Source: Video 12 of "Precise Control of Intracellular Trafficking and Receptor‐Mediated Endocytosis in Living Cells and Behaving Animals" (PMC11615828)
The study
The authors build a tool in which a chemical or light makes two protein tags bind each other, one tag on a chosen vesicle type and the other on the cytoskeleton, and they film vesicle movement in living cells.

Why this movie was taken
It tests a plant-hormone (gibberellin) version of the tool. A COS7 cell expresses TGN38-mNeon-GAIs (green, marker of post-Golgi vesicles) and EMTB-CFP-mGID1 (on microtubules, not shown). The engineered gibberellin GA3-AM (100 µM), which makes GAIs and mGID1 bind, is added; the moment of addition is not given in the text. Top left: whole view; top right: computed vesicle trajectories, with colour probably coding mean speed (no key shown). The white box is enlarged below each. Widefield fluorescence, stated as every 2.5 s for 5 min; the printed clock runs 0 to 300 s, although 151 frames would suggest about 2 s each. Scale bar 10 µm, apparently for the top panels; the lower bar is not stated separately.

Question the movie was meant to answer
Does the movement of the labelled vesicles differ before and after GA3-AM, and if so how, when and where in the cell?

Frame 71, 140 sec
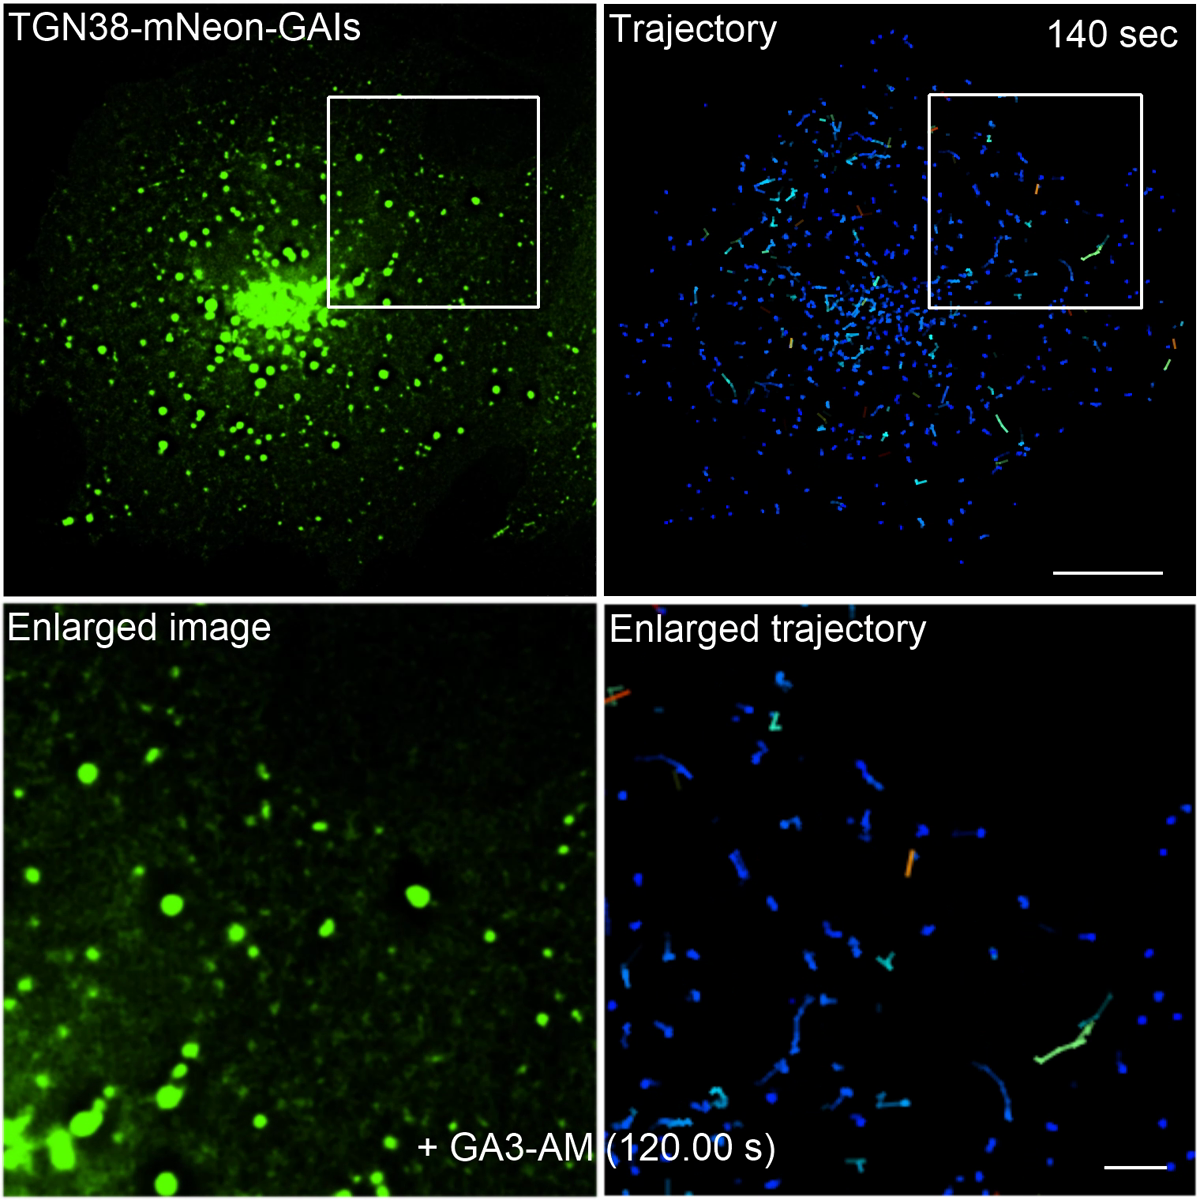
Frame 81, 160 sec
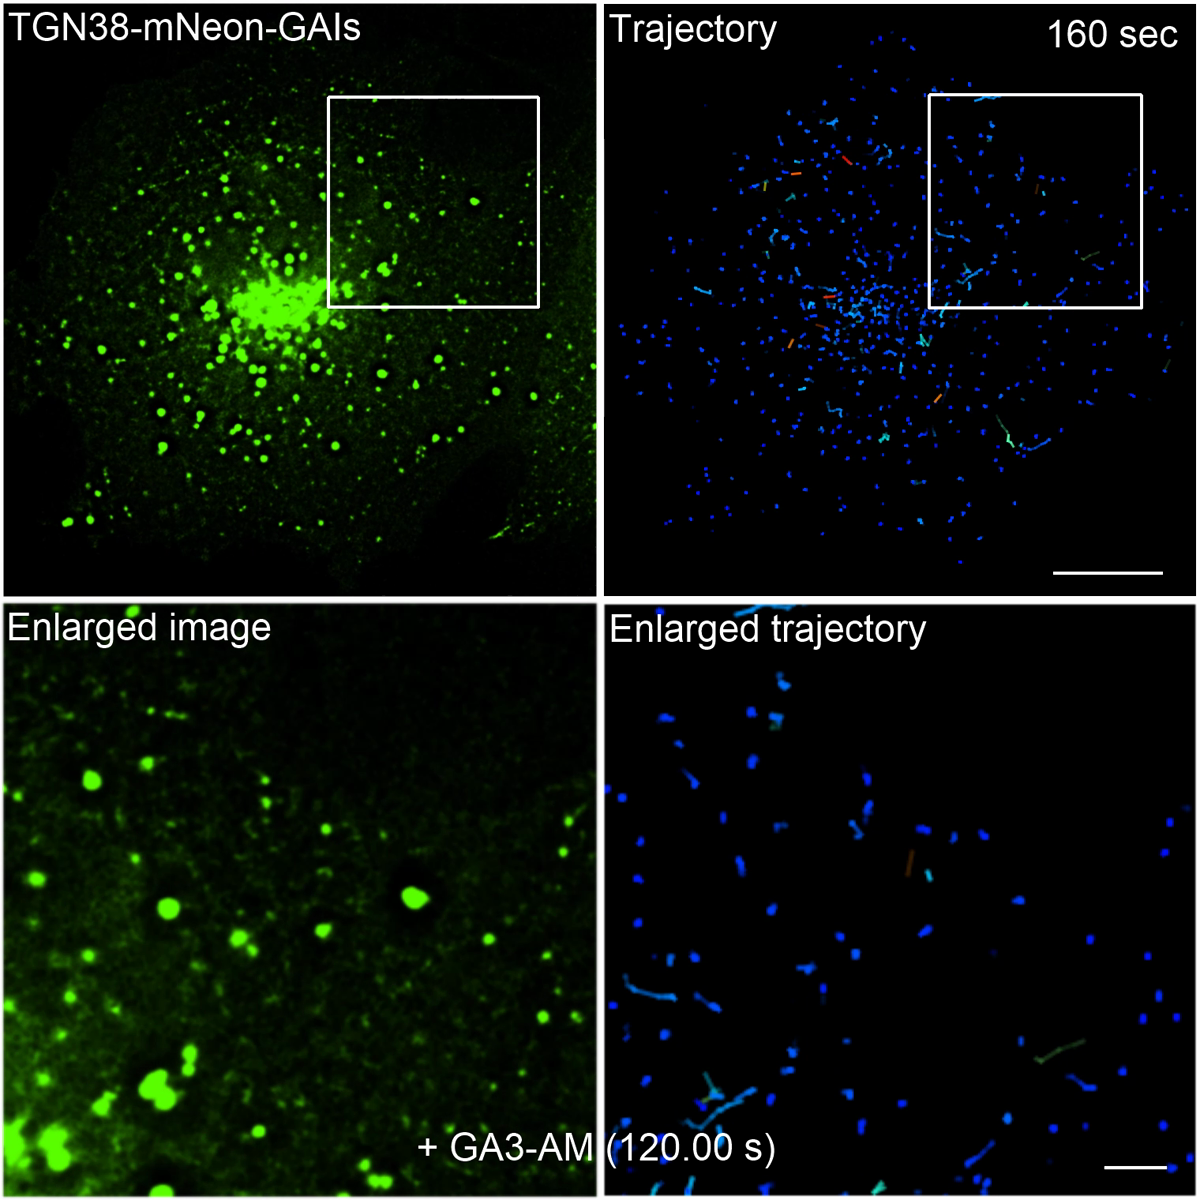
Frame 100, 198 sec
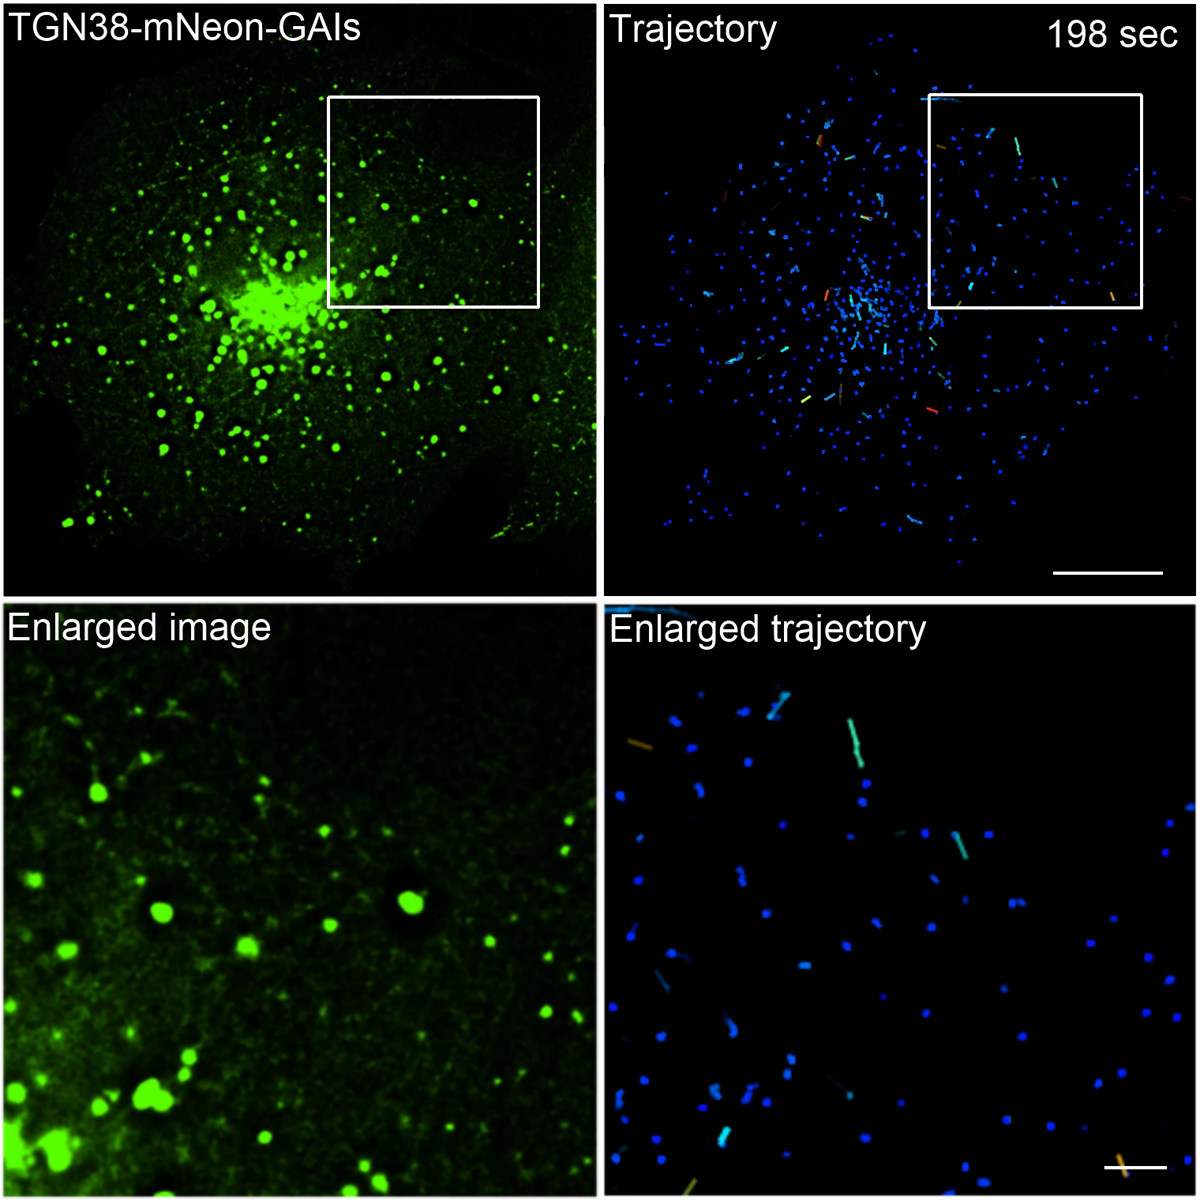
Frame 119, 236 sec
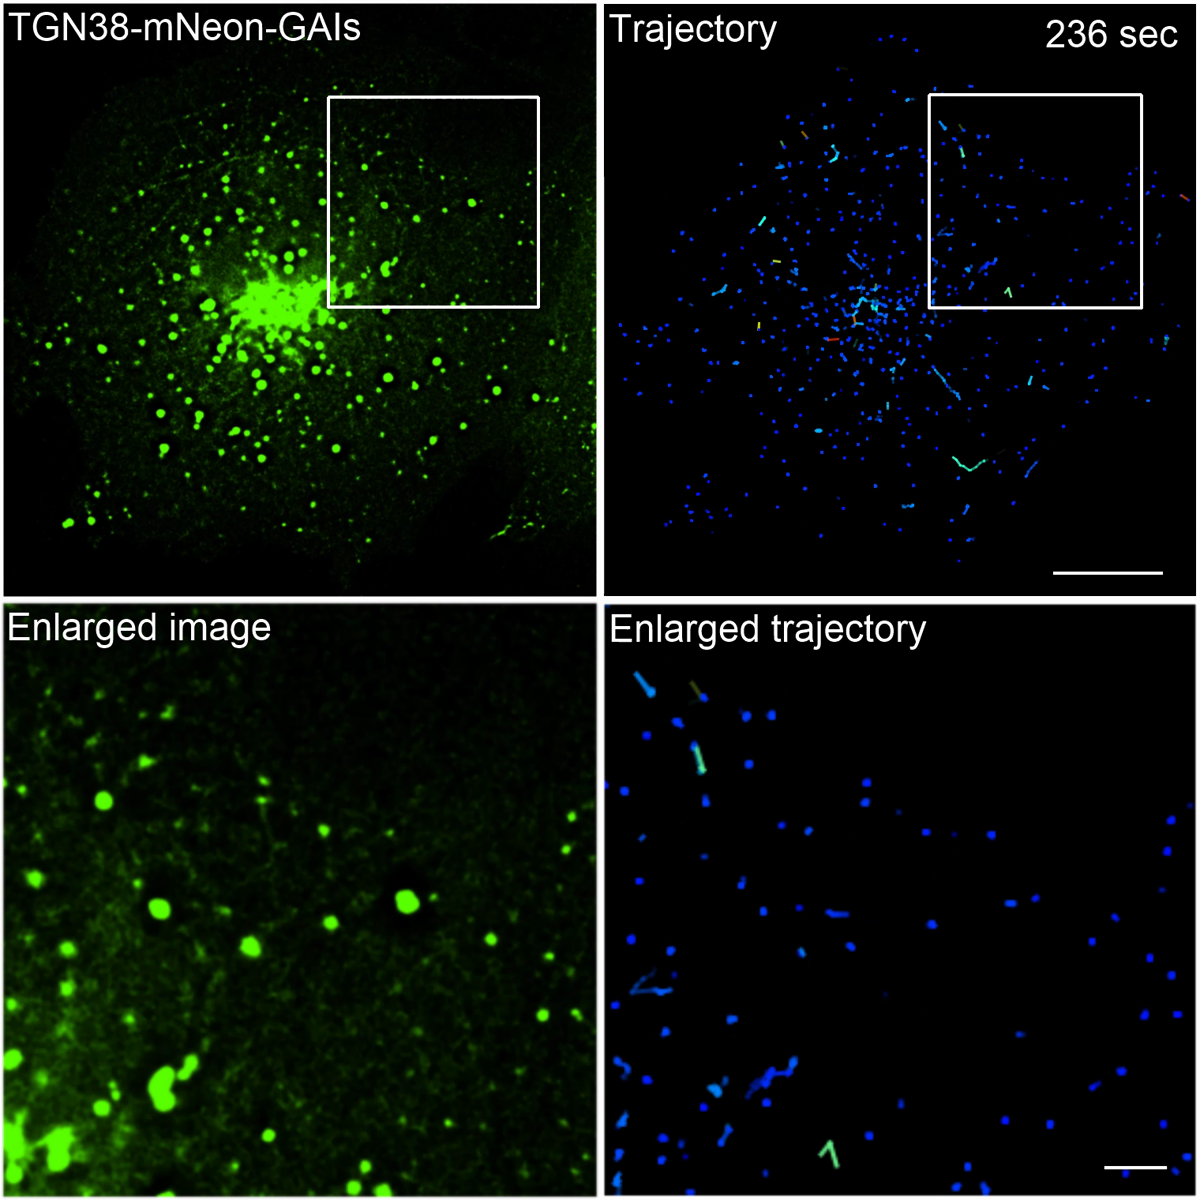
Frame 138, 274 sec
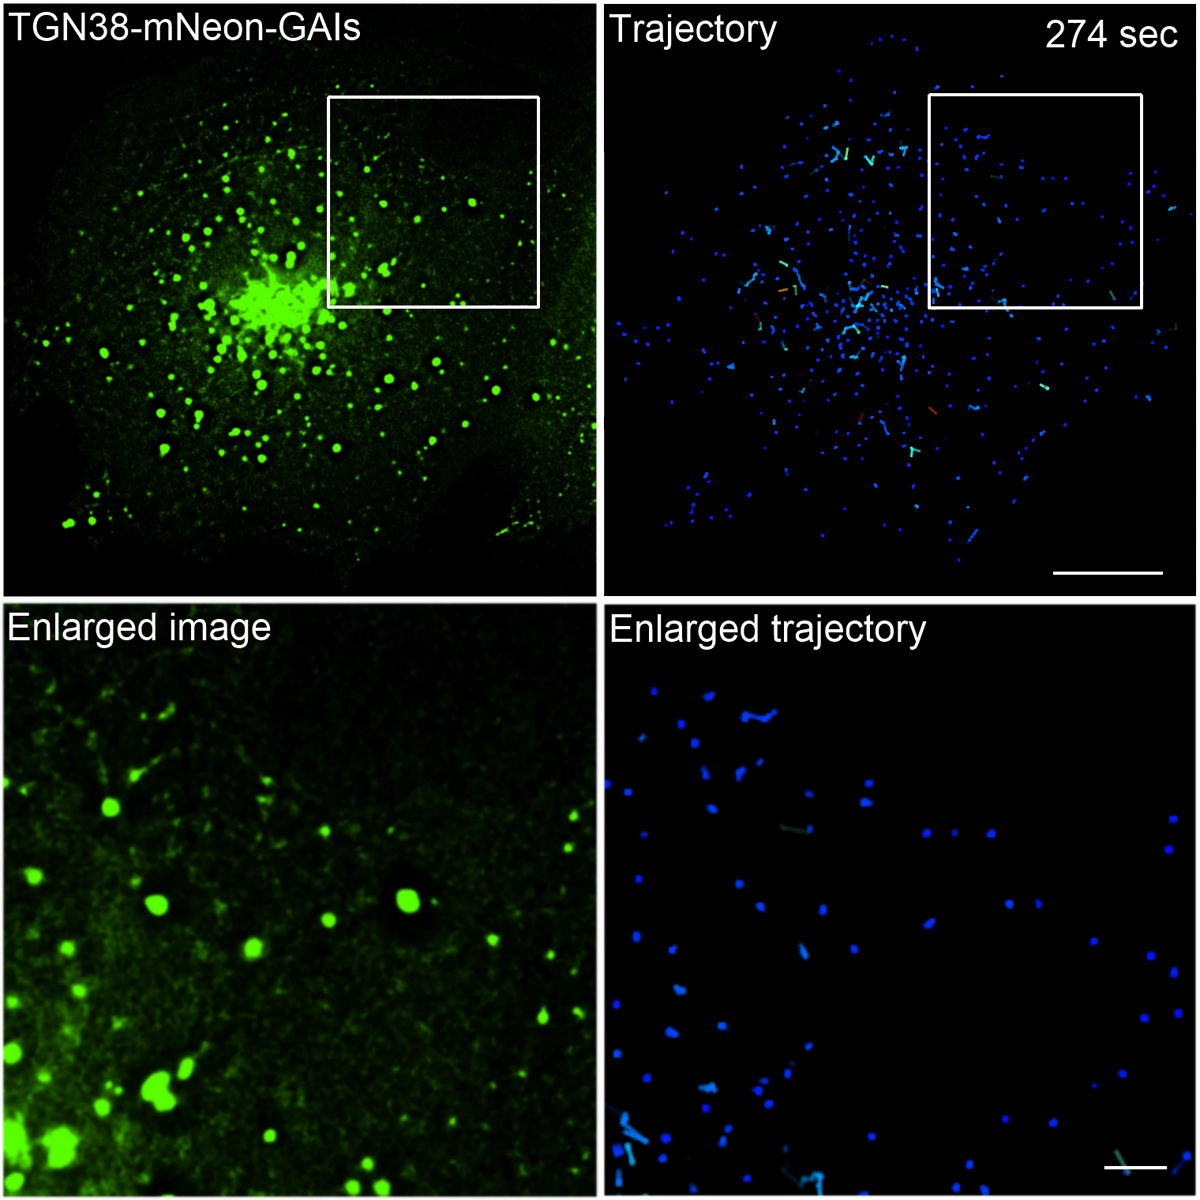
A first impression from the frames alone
After GA3-AM the fine TGN38 membrane assembles into stationary threads, while large vesicles freeze where they are. Seen: dim signal that reshuffled within seconds stops moving from about 130-140 s. It lines up in rows by 148-160 s, and these become more continuous until one reaches about 15 µm by 274 s (from the notes). Large vesicles do not redistribute into rows. Movement has nearly reached its low by about 160 s, but threads keep becoming more continuous, so braking and membrane spreading may be two steps. Inference: GAIs–mGID1 bonds could capture small carriers, or zip tubules along microtubules. The thread membrane may not be post-Golgi at all: overexpressed TGN38 in the ER or plasma membrane could be drawn onto microtubules, which would suit long continuous threads. If so, the tool would reshape a compartment it was not aimed at.

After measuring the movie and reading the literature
Dim Golgi-marker membrane lights up microtubules after clamping
In one filmed cell, when a drug clamps a Golgi-vesicle marker to microtubules, the large vesicles stop where they are and a dimmer pool of the same marker settles into long still threads, of which the longest very probably lies on a microtubule bundle; what membrane makes up that pool is untested.

What cannot be tested comes first: this cell has no marker for the dim membrane, no microtubule movie, and no vehicle or untagged control with GA3-AM. The identity of the threads' membrane is therefore inference.

What is seen: the tool stops the bright Golgi-marker vesicles, and a dim pool of the same marker between them comes to rest in fine threads. Before the drug neither single frames nor time medians show threads; rows appear 22-34 s after the label and lines follow. Straight segments in the upper cytoplasm triple, 0.48 to 1.50. In the enlarged box no clear change was measured. Dim signal becomes still with a time constant of about 9 s. Bright vesicles stay put and do not become enriched on the longest thread, near which they were already denser.

Figure S12a prints EMTB in this same cell, and its green panel matches frame 1 of the movie. A bright microtubule bundle carried across lies within about 0.55 um of the longest thread over some 21 um. Only 1 of 600 random placements did as well late in the movie; before the drug the match was not significant, and just after it was borderline (p = 0.068). This is one of four structures traced, by hand and not blind: two others are confounded by cell edges and one shows no thread. I put a microtubule bundle under this thread at 88%.

With rapamycin, threads appear in 3 of 3 opened cells with clamped TGN38 (S4; S8 with Tau; S7 after 24 h) and in 0 of 3 controls, one cell each. The control panels differ in processing or magnification. LAMP3 with GA3-AM shows no clear threads, though one of two areas rose from 0.75 to 1.26; this speaks weakly against surface membrane.

Small diffusing carriers are my first choice for the pool; such vesicles are caught on tagged mitochondria in about half a minute (PMC10587482), slower than the stilling here. ER or endosomal tubules, or soluble tag, remain open. The proposed slower second step is not established: it appears on a path fitted to late frames and disappears on the unrefined microtubule path.

The paper plots only speed for this experiment. Figure S7b prints such threads without remark, and legends say tagged material moves onto microtubules, so recruitment is the expected outcome of the design. What is left is a practical point: tracking bright vesicles misses a second TGN38 pool that the clamp also holds, and markers for ER, endosomes and small carriers beside EMTB would identify it.

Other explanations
1. Off-target compartment (ER or endosomal tubules) drawn onto microtubules: about 20%. For: long lines, smooth in S7 and S8. Against: no reticular ER pattern seen before drug. Untested: no ER marker.
2. Soluble or cleaved tag binding microtubules: about 15%. For: the supplement states that soluble mNeon-FKBP translocates to microtubules, and Rab5b, which has a cytosolic pool (established knowledge), gives the strongest network. Against: grainy dim signal; background percentile falls only 9 to 8 grey levels, too coarse to decide.
3. Plasma membrane: about 5%. Against: LAMP3-GAIs labels edges and filopodia yet shows no clear threads with the same drug (one cell), though one area rose 0.75 to 1.26.
4. Artefact (threads present but blurred, deconvolution, compression, or stillness alone): about 5%. Against: absent in pre-drug medians, present in single frames after, absent in S5. Limit: the S5 panels are processed differently from S4 and could hide dim threads.
5. Zippering of large vesicles: unlikely; bright vesicles stay round and in place.

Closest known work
PMC11615828 (source, opened): nearest. Same cell and intended trapping on microtubules; soluble tag said to translocate to microtubules; TGN38 threads printed in Fig S7b but not described or measured. PMC10587482 (opened, passages): small nanovesicles captured by rapamycin dimerisation on mitochondria, T1/2 26.6 s, mostly diffusive; same principle, different surface and marker (TPD54). Seen only as search openings, not opened: PMC7039206 (TPD54 rerouting captures 30 nm vesicles), PMC7689464 (golgin capture at mitochondria), PMC12237251 (vimentin coupled to motors). What is left as new: the description and timing of a dim TGN38 pool drawing microtubule-like threads while bright vesicles only stop. Six searches found no paper describing this; the search covers titles and abstracts of open papers only.

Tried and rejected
Whole-area line-filter percentile: no drug-locked change, uninformative. Three further EMTB structures: two confounded by cell edges visible before the drug, one without a thread. Green-blue correlation in S8 (0.81 to 0.88): rises, but the composite mixes cyan into green, so not counted. Two-step kinetics: path-dependent, rejected as a claim. Background loss test: limited by 8-bit values of 5-9. Threads in the white box: not measurable. Compartment markers, nocodazole and a GA3-AM vehicle control: not available.

